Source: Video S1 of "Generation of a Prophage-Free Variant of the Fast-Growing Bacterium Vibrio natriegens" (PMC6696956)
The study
The authors examine two prophages (viral DNA carried in the bacterial chromosome) of the marine bacterium Vibrio natriegens ATCC 14048, delete them, and compare the resulting strains with the wild type under several culture conditions.

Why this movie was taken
It follows the wild-type strain in BHIN (brain heart infusion plus 15 g/liter NaCl) at 30°C, with no drug stated; it probably serves as the untreated reference for the other movies. Exponential-phase cells were loaded into a shallow microfluidic growth chamber (at least 1.15 µm high) with medium flowing at 300 nl/min. The image appears to be phase contrast only, in one panel, with cells dark on a grey background; there is no fluorescent marker. The printed clock runs from 0 to 200 min over 101 frames, some of them repeats. Scale bar 5 µm.

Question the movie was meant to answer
How do wild-type cells behave over time in the chamber under standard medium conditions?

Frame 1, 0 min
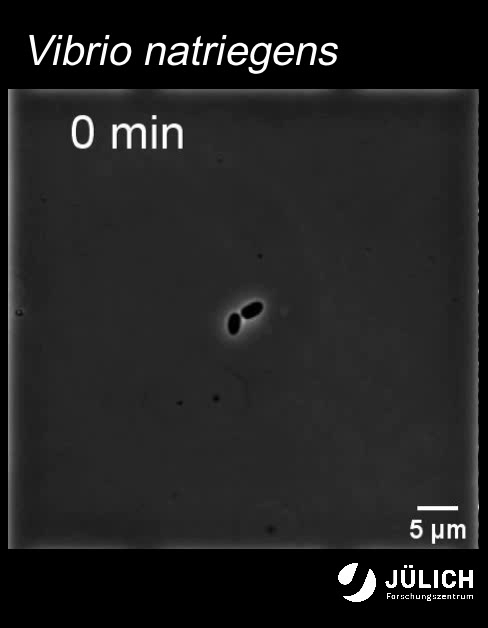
The system is a founder pair of wild-type Vibrio natriegens, a Gram-negative marine rod known from other work as one of the fastest-growing bacteria, doubling in roughly 10 to 20 minutes in rich, salty medium. Such growth rests on abundant ribosomes and overlapping rounds of replication on two chromosomes. Each cell builds wall along its length, then the FtsZ ring directs septation at midcell. The chamber's low roof should hold descendants in a near-single layer while flowing BHIN renews nutrients and sodium, which the organism's Na⁺-driven transport and respiration use.

Each cell also carries two prophages, kept mostly silent by repressors. In a lysogenic population, a few cells may induce spontaneously, make phage and burst. This untreated run therefore tests how steadily a lineage grows and whether any members lyse without a drug.

At the start, both cells are intact: they are uniformly phase-dark, meaning dense cytoplasm behind a sealed envelope. They are plump rods, just under 3 µm long, with no visible midcell constriction, so both look early in their division cycle. They touch near their poles at an angle, so they are probably sisters that recently separated, though chance contact during loading is possible. Neither shows the pallor of lysis.

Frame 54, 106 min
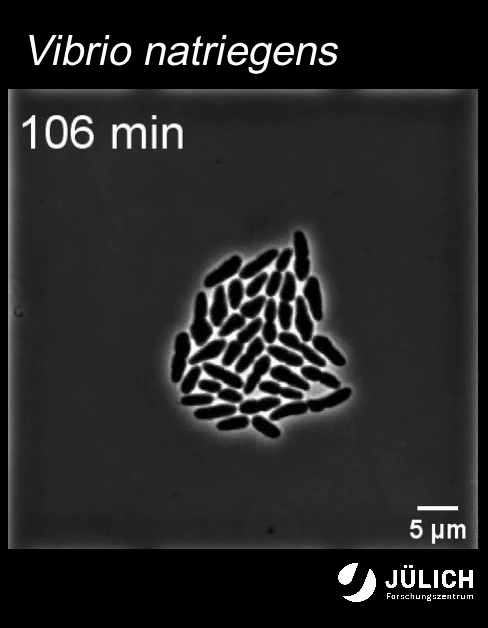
The lineage is in sustained exponential growth: the two founders have become a colony of about 45 cells, four and a half rounds of doubling, averaging 23 to 24 minutes each. That is slower than the species' best rates (under 10 min in optimal conditions, PMC8397650), probably because 30 °C is below its optimum, perhaps with an early lag after loading.

The first three rounds ran nearly in step: both founders elongated and constricted at midcell by 20 min, giving four cells by 26 min, eight by about 50 min and sixteen by about 74 min. Now short newborns lie among long, deeply constricted rods, so synchrony has faded, as expected when small differences in size and septation timing build up. Septation still follows elongation, with no runaway filaments of the kind a DNA-damage response can produce.

Growing cells push on their neighbours, turning the cluster into a single-layered patch of locally aligned rods. One rod on the left flank has begun to lose its shape: its lower half broadened from about 96 min into a bulb, the first visible shape defect. All cells remain phase-dark, and no ghosts are visible. The gap near one edge opened as a long rim rod bent away from the colony, with no cell disappearing there. Prophage lysis is therefore rare or absent so far.

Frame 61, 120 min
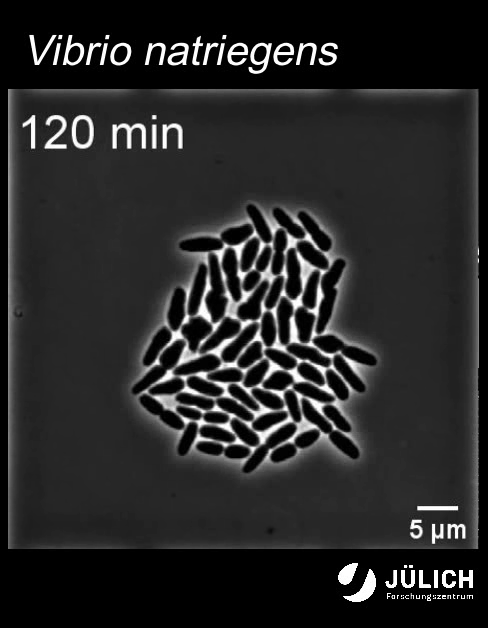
The lineage is still growing exponentially, rising from about 45 to about 70 cells in 14 min. The area covered by cells grows a little faster, doubling in roughly 18 min, so crowding has not slowed growth and the flowing medium probably still feeds interior cells. Newborns, long rods and constricting cells remain mixed.

Growth pressure now reshapes the patch. Between 110 and 112 min, rods beside the edge gap swung abruptly outward and the gap closed, supporting packing as its origin. New gaps come and go as rods slide, and chains at the rim fold at their division sites, fanning daughters outward.

Some cells have poor shape control. On the flank, the swollen half of the bulbous rod was deeply pinched off by 112 min and a separate, lumpy, widened cell by 118 min; several neighbours are club- or wedge-shaped. Local errors in wall synthesis or division placement are possible, as is squeezing of the cells by the low roof. The lumpy cell stays phase-dark and intact, with no lysis, so its shape alone does not indicate prophage induction.

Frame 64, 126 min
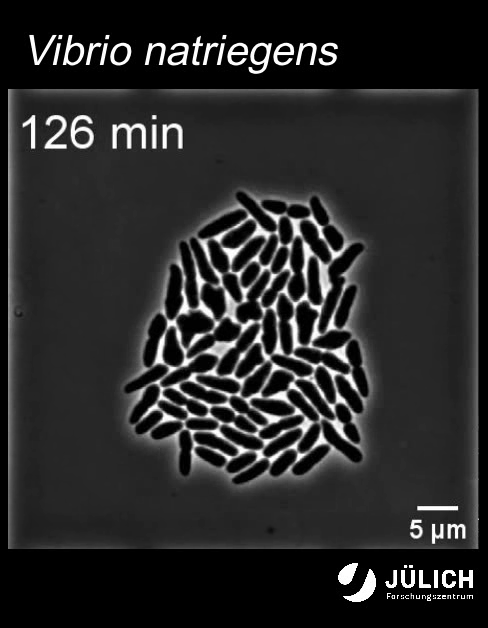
The wild-type lineage keeps its pace, reaching roughly 90 cells after 6 min. Growth pressure is rearranging the rim. The outer cell of a two-cell chain on one flank swung about its junction within 4 min, first outward and then down, and came to lie against the colony's side. Near the top, a protruding rod later tucked over its neighbour. These folds probably occur when elongating cells overload weak contacts between poles.

The shape defects are not stopping division. In the interior, at least two club-shaped cells split into a fairly normal slim rod and a broad, blunt sister, so septation works but the deformity passes mainly to one daughter. Old wall is inherited rather than rebuilt at each division, which could explain this. The clustering of misshapen cells suggests shared ancestry, though a local mechanical cause remains possible. The original lumpy cell has enlarged without dividing. All cells remain phase-dark, so there is still no visible lysis.

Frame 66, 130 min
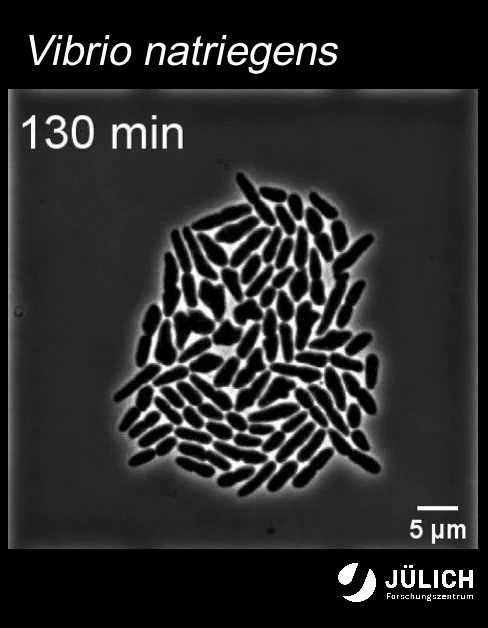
The lineage keeps growing, reaching roughly 105 cells, in line with a doubling time near 20 min. Rods are finishing septation both at the rim and inside: one on each flank now shows two daughters separated by a deep cleft.

Growth pressure is breaking up end-to-end pairs. A two-cell chain projecting from the lower rim tilted, then by 130 min lay flat against the colony's side. On the opposite flank, a pair stayed in line until 128 min, then its upper cell swung outward within 2 min. That hold-then-snap timing suggests poles stay attached after division until compression or torque overcomes the junction, though the link itself is not visible.

The most misshapen cells are still enlarging, with little sign of division. The original lumpy cell has become hooked, with a leg beside a broad body, suggesting that wall is being added away from a single axis. Gaps persist around these cells, probably because irregular shapes cannot align. All stay phase-dark, so their envelopes appear intact and no lysis is visible.

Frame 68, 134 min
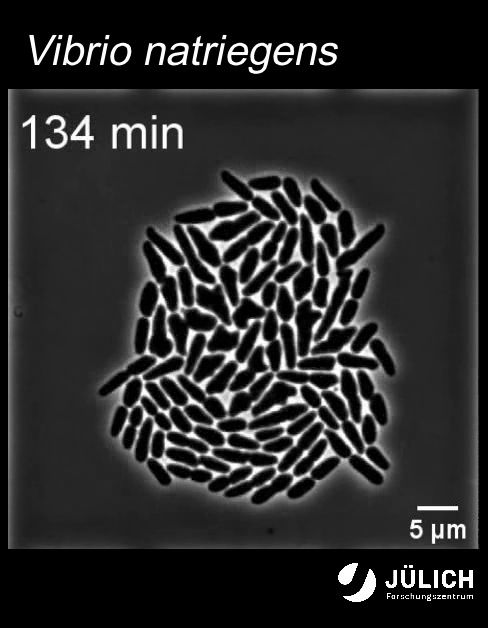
Even the most misshapen cells can divide. The hooked lumpy cell narrowed at its elbow by 132 min, and by 134 min its leg and broad body are separate cells. Nearby, two more irregular cells each split into a slimmer rod and a broad or angular sister. Division is therefore delayed rather than blocked, and deformity again passes unequally to daughters. FtsZ probably still finds a workable site, perhaps a narrow neck or a space between segregated chromosomes. Several other lobed cells enlarge without dividing.

The colony is near 120 cells, consistent with its earlier pace. Growth pressure turned interior rods upright by 132 min, closing much of a central gap while another opened below. Between 132 and 134 min, rods on the lower left rim swung together toward the colony's edge, suggesting a buckling release. All cells stay phase-dark, with no visible lysis.

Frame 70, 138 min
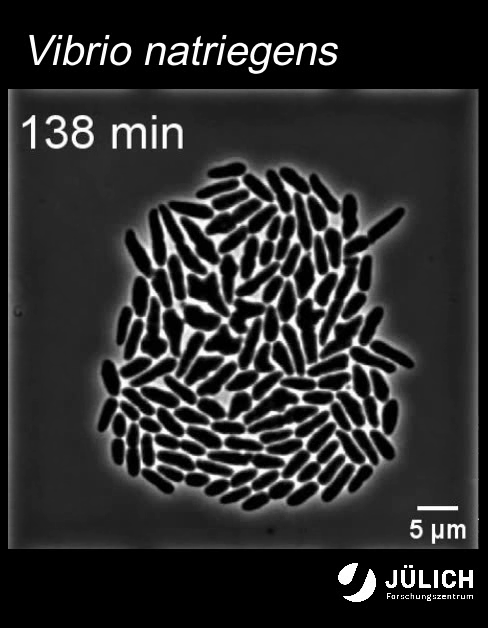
The colony keeps growing, to roughly 135 cells, and ordinary rods still divide on schedule. A long interior rod and the rod projecting from the upper right rim have each completed separation; the rim daughters remain in line, consistent with temporary attachment at their poles.

Growth pressure is folding the rim where neighbours give least support. The chain projecting from the left flank held its direction until 136 min, then its outer cell turned upright against the colony by 138 min. Along the top, rods collapsed into a parallel stack in the same 2 min, repeating the hold-then-snap pattern.

The interior deformed cells enlarge more than they divide. One deepens its notch between diverging lobes, another stays three-pointed, and a third keeps a broad side bulge. This suggests wall synthesis at several sites, perhaps around misplaced pole-like regions, as in branching mutants of other rods. Shape failure has not become envelope failure: all stay phase-dark, with no visible lysis.

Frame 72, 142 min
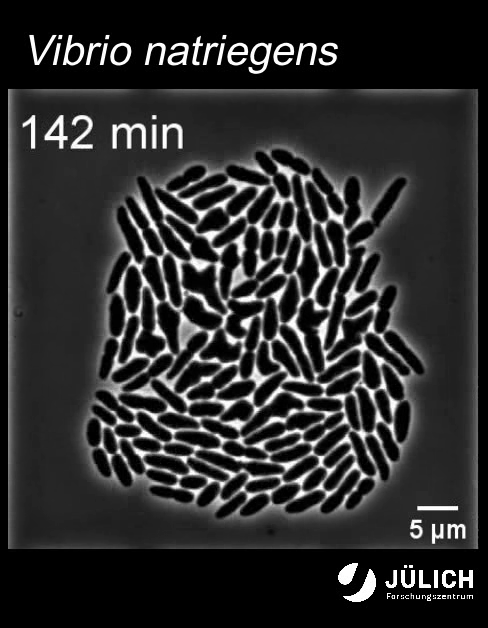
The misshapen cells are dividing again, so enlargement without division was only a pause for some of them. The notched central cell has split by 142 min into a nearly straight rod and a tightly curved, C-shaped daughter. To its right, a cell with a lobed head and a long leg now has a narrow cleft between the two, and on the upper left a club-shaped cell has yielded a slim rod and a blunt sister. Septa therefore probably form where a narrow neck or arm meets a broad body, leaving one daughter with most of the deformity. The large multi-pointed cells keep growing undivided, perhaps because they lack a clear midcell axis.

Ordinary rods keep dividing, taking the colony to roughly 160 cells. Growth pressure reorganised the left flank within 2 min: rods above its waist lined up along the edge while those below turned outward. The lower central gap closed as another widened among the lobed cells, supporting a packing origin. No cell has paled or lysed.

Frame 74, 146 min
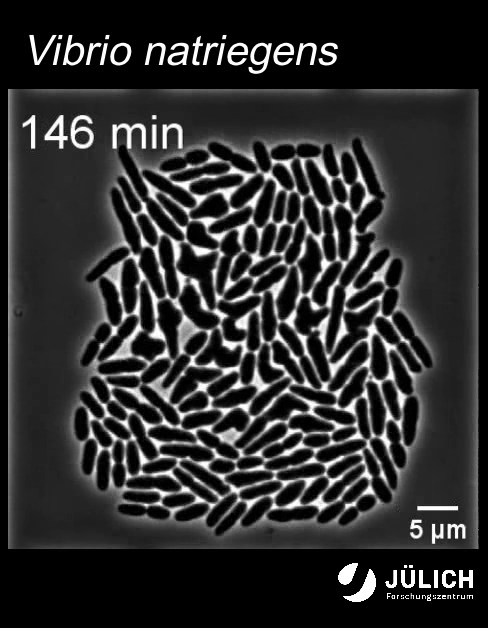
The misshapen cells are still resolving by splitting at necks. The lobed cell right of the colony's centre and its long leg are now separate; farther right, an irregular cell has parted into an angular head and a slimmer leg; and above the centre a rounded head has separated from its rod. This supports narrow arms as usable division sites, perhaps because FtsZ closes a ring more readily there. The large multi-pointed cell, the C-shaped daughter and a wishbone-like cell remain undivided, so septation still leaves some deformity behind.

Growth pressure folds the rim by more than one route. The rod projecting at the upper right swung steadily inward over both 2-min steps, its inner pole staying near its neighbour like a hinge, so hold-then-snap is not universal. On the left flank, a rod held its place until 144 min, then flipped outward. A central gap filled as an interior rod divided and a daughter turned into it, while another opened below.

The colony is near 190 cells, keeping a doubling time of about 19 min, with no visible lysis.

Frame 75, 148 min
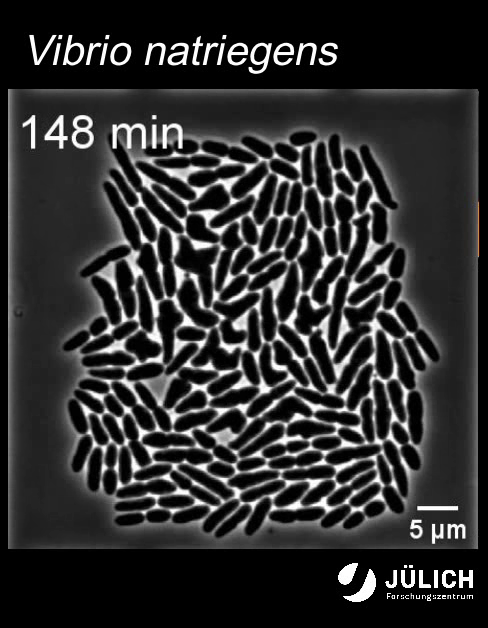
The interior is relieving crowding by letting ordinary cells turn while misshapen ones stay put. Beside the cross-shaped cell left of centre, a short rod swung from oblique to horizontal and filled the gap, while another opened just below it. A straight rod can pivot into free space; branched neighbours probably interlock, so the voids around them shift more readily than the cells do.

Septation continues in both groups. A club-shaped cell near the upper right has separated into an angular head and slim leg, another division at a neck. Just above the centre, an ordinary rod is pinched into two short daughters. The large multi-pointed cells remain undivided. A round body about 0.5 µm across sits between the edge of one of them and its neighbour, perhaps a minicell or bleb.

Rim rods also yield to growth pressure: a slightly curved rod below the upper right corner turned upright in 2 min, and a pair at the left waist swung outward toward the horizontal. The colony is near 200 cells, all still phase-dark, with no visible lysis.

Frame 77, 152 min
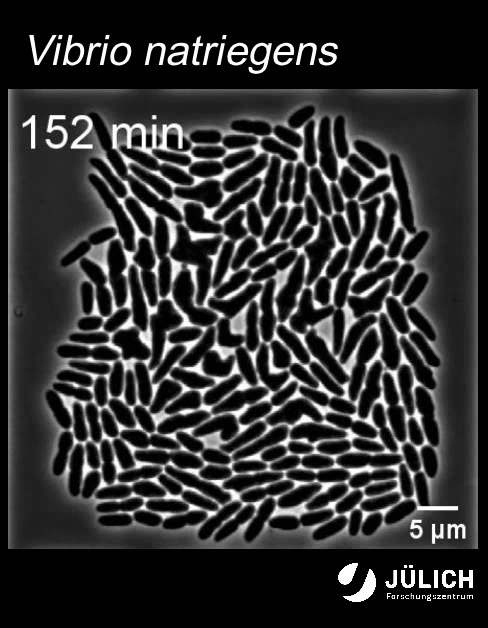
One of the large multi-pointed cells has now divided, so deformity delays septation there but does not block it permanently. Just below the L-shaped cell near the centre, an arm has separated as a slim rod by 152 min, leaving a notched, cup-shaped sister. Much of the abnormal wall again stays with one daughter. The three-pointed cell to the right and the large lobed cell above it keep growing undivided.

Ordinary division and movement reshape the packing together. A long rod beside the three-pointed cell has split into two tapered daughters, and a gap widens between that cell and the lower daughter. On the left, rods turned progressively upright and closed the large gap, while the outer cell of a flank chain held until 150 min, then apparently folded against the colony. The rod projecting above it is now a two-cell chain.

A slender corner rod, the one that swung inward on the upper right rim, has grown from about 6 µm at 142 min to 9–10 µm without visibly dividing; it may be a late divider. Growth continues, to about 235 cells, without visible lysis.

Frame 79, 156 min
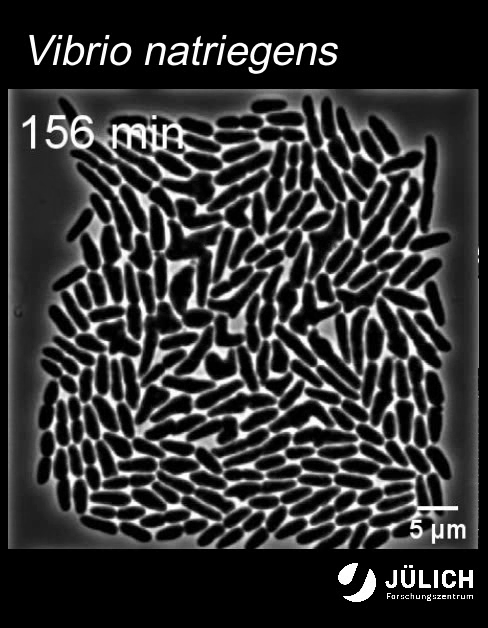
The misshapen cells keep resolving at necks. Above and to the left of the three-pointed cell, a club-shaped cell narrowed by 154 min and had split by 156 min into a slim rod and an angular sister. Left of centre, a boot-shaped cell has parted into a broad oval body and a short rod. The three-pointed cell and the large lobed cell above it remain undivided, so division still sheds rod-like pieces while leaving deformity behind.

Growth pressure reorganised the left waist. Its stacked rods stayed nearly horizontal until 154 min, then tilted downward together within 2 min, another collective release. Above them, an outer flank rod swung upright, then leaned outward again, so a fold against the rim can reverse.

The long corner rod has reached roughly 12 µm without clearly separating. Ordinary rods keep dividing, taking the colony to about 275 cells. Its lower rim now meets the edge of the view, so later counts may miss descendants. No lysis is visible.

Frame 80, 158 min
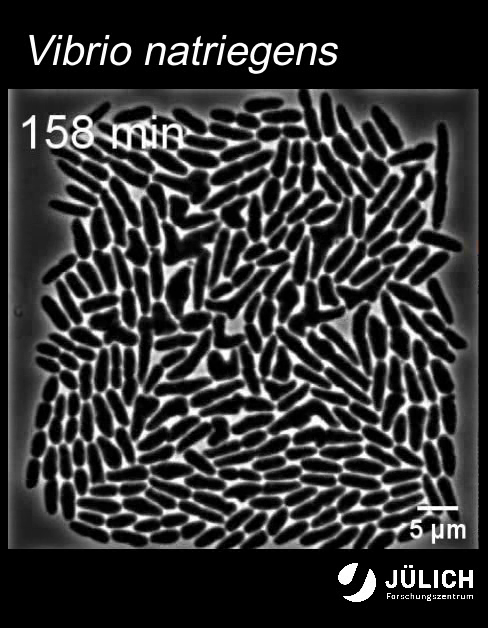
The misshapen lineage keeps shedding rod-like daughters. Near the upper right, a cell with a forked head has divided through its long leg, releasing a fairly straight rod and keeping the fork in its sister. Lower on that side, a club-shaped cell has parted into a slim rod and a broad, angular sister. Septation through the more regular part again leaves most of the abnormal wall in one daughter. The three-pointed cell and the large lobed cell above it remain undivided.

Ordinary rods absorb the crowding by pivoting. A tapered rod below the three-pointed cell tipped from upright to oblique, its upper pole crossing the void, so the gap now lies on the rod's other side. The space was relocated, not filled.

Both flanks moved outward by roughly 1 µm, probably as growth across the interior adds up at the margin, and a protruding right-hand rod tilted downward. The long corner rod, near 12–13 µm, still shows no clear separation. No lysis is visible.

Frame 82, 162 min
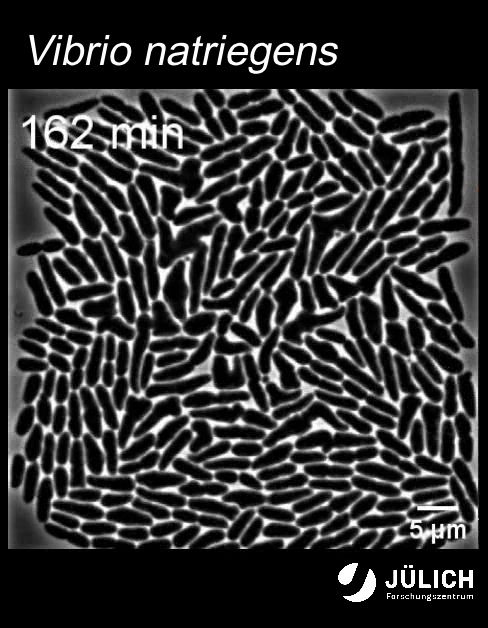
The three-pointed cell has finally divided: its upright arm pinched at the base and lay free as a short rod by 162 min, leaving a body with a long side arm. The L-shaped cell near the centre also parted at its elbow, and a neighbouring rod tipped into the void it had enclosed. Septation at narrow necks therefore reaches even long-delayed cells. The large lobed cell above still has not divided. Round bodies about 0.5 µm across sit in its notch and at a cell pole below the centre; they could be minicells, membrane blebs or debris. The lobed cell's own cytoplasm stays dense.

The corner rod has grown to about 15 µm, now qualifying as a filament. It lengthened from about 6 µm in 20 min, much the colony's own growth rate, so its elongation is normal and its division is delayed or failing. Only shallow indentations mark its sides.

Growth has pushed the upper rim to the edge of view, so later counts will be minimum values. On the right, the protruding rod reversed its tilt by 160 min; on the left, an oblique rod swung outward and now looks like a pinched pair. No lysis is visible.

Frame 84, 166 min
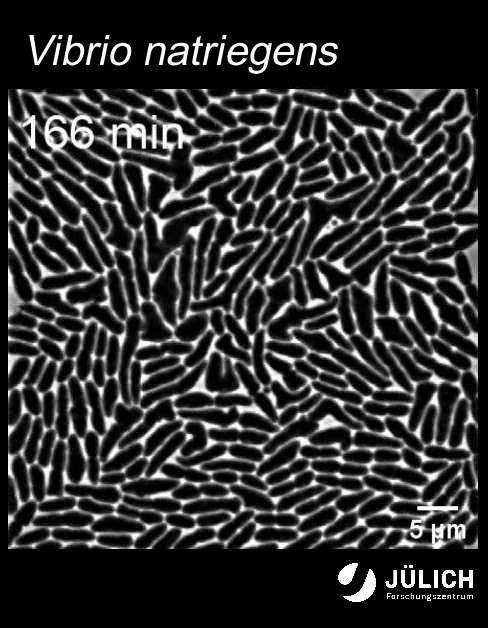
The colony has outgrown the field: its last free margins closed except at a few points, with roughly 380 cells wholly or partly in view. Displacement increases with distance from the colony's centre, so growth throughout the interior, not only at the rim, drives the spread. The rods are still packed as a near-single layer. The corner filament was carried to the right edge. By 164 min it carried shallow pinches about 4 µm apart, and at 166 min a cleft seems to open at the upper one. It was therefore probably dividing late into near-normal lengths, but it has largely left the view, so completion stays unconfirmed.

Crowding is pressing ordinary cells into the hollows of misshapen ones. A small bent cell now sits in the notch of the forked cell above the centre, the void beside the U-shaped cell has shrunk, and that cell's arms have drawn closer together. A rod also lies under the three-pointed cell's remaining arm.

The large lobed cell and the V-shaped cell to its left remain undivided. The lobed cell's notch holds a round dark body about 0.5 µm across beside a fainter one, possibly minicells, shed vesicles or debris. The cell itself stays phase-dark, so they are not evidence of lysis.

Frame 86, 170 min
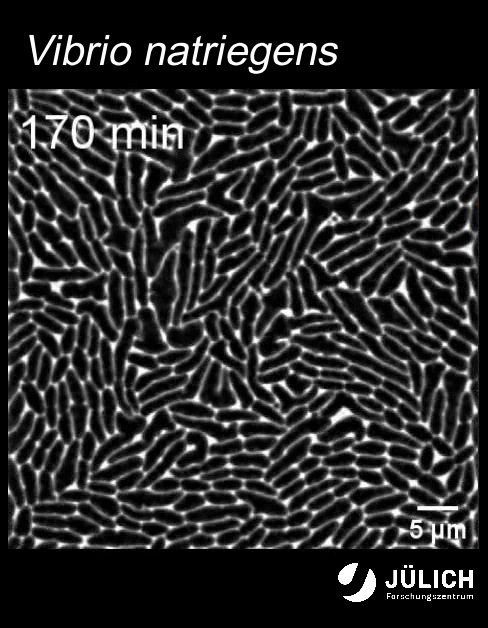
The colony now behaves as a confined, flowing layer: growth inside the view is matched by cells pushed out past its edges. The last open margins closed by 168 min, so counts here no longer measure the lineage's growth.

The three-pointed cell has shed its remaining side arm, which lies as a separate rod beside a hooked body by 170 min. Successive septa have thus trimmed two rods from it, again leaving the deformity with the body. The large lobed cell remains undivided, its specks still in the notch.

Two upright rods to the right of it held their angle until 168 min, then tilted together toward the neighbouring oblique rods, so release also occurs in the interior. Lower right, a horizontal rod divided by 168 min; its daughters then pivoted apart around a new gap. Under the wedge-shaped cell, the void persists, probably because that cell bridges it.

Boundaries are thinner throughout, consistent with tighter packing, though a focus change could contribute. No lysis is visible.

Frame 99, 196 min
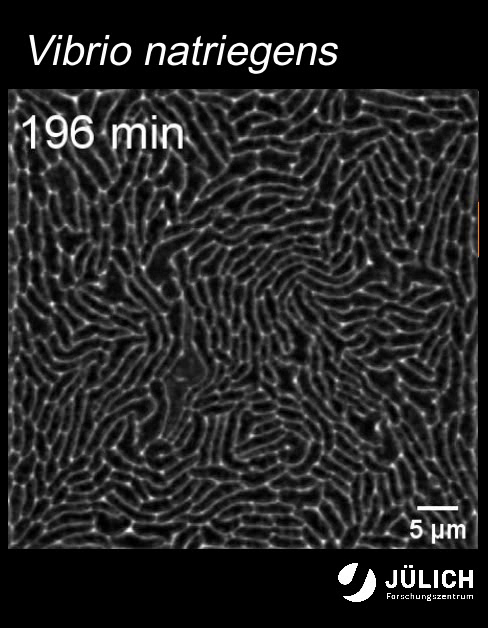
The colony is now being compressed as well as pushed outward: cells keep growing faster than they can leave the view, so the layer fills its last free space and then buckles. Voids shrank through 178 min and were nearly gone by 184 min, while straight rods became wavy, S-shaped or hooked. The envelope is stiff but elastic, so lateral load probably bends it, and wall growth could fix some curvature. Aligned stacks folded into chevrons left and right of centre, and a whorl-like patch stands out below the centre at 196 min. Thinner boundaries fit loss of medium between cells, though tilting, overlap or defocus could also contribute.

The shape defects persist. A broad cell left of centre was carried about 10 µm downward and paled steadily from about 170 min. By 196 min its interior is roughly midway between its neighbours' darkness and the original medium, and far paler than they are. It has not suddenly emptied. Flattening under the roof, the paler centre that phase contrast gives wide objects, or slow loss of cytoplasmic density are all possible. The bodies in the lobed cell's notch can no longer be followed. No burst is visible, but an isolated lysis would now be hard to recognise.

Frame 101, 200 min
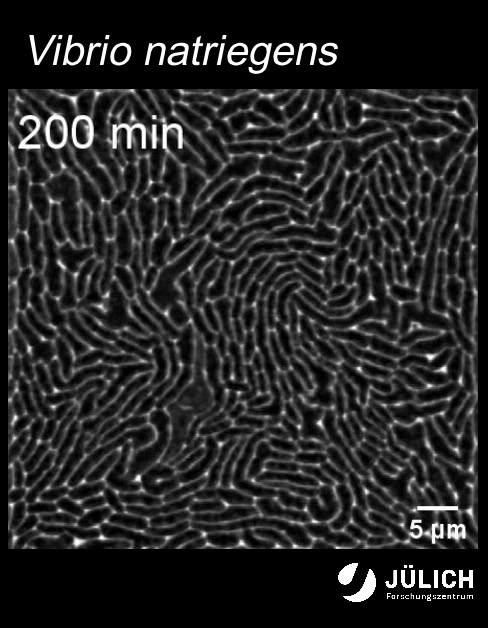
The packed layer releases part of its load by moving in steps. Growth throughout the patch pushes cells toward whichever exit resists least, here past the lower edge. Cells right of centre advance 1 to 2 µm by 198 min while the left flank stays almost still; then the left side follows, moving about 3 µm at mid-height in 2 min. Over that last step, displacement rises from near zero at the top to about 4.5 µm toward the lower right. A gradient like this is flow within the layer, with growth adding up along the path to the exit, not a shift of the whole view.

The movement unfolds the lower whorl into a stack of short, nearly straight rods. Wavy rods there straighten within minutes, so much of the bending was probably elastic rather than fixed by wall growth, though a hooked cell persists. Aligned boundaries across the stack suggest recent divisions. Small medium-filled gaps reopen, most clearly near the right edge, consistent with local unloading; the left chevron survives.

The broad, pale cell is carried along with its outline intact and pales no further, which argues against a burst but leaves gradual density loss possible. Over 200 min the untreated wild type shows sustained growth, some shape defects and no recognisable lysis, although rare prophage induction cannot be excluded.

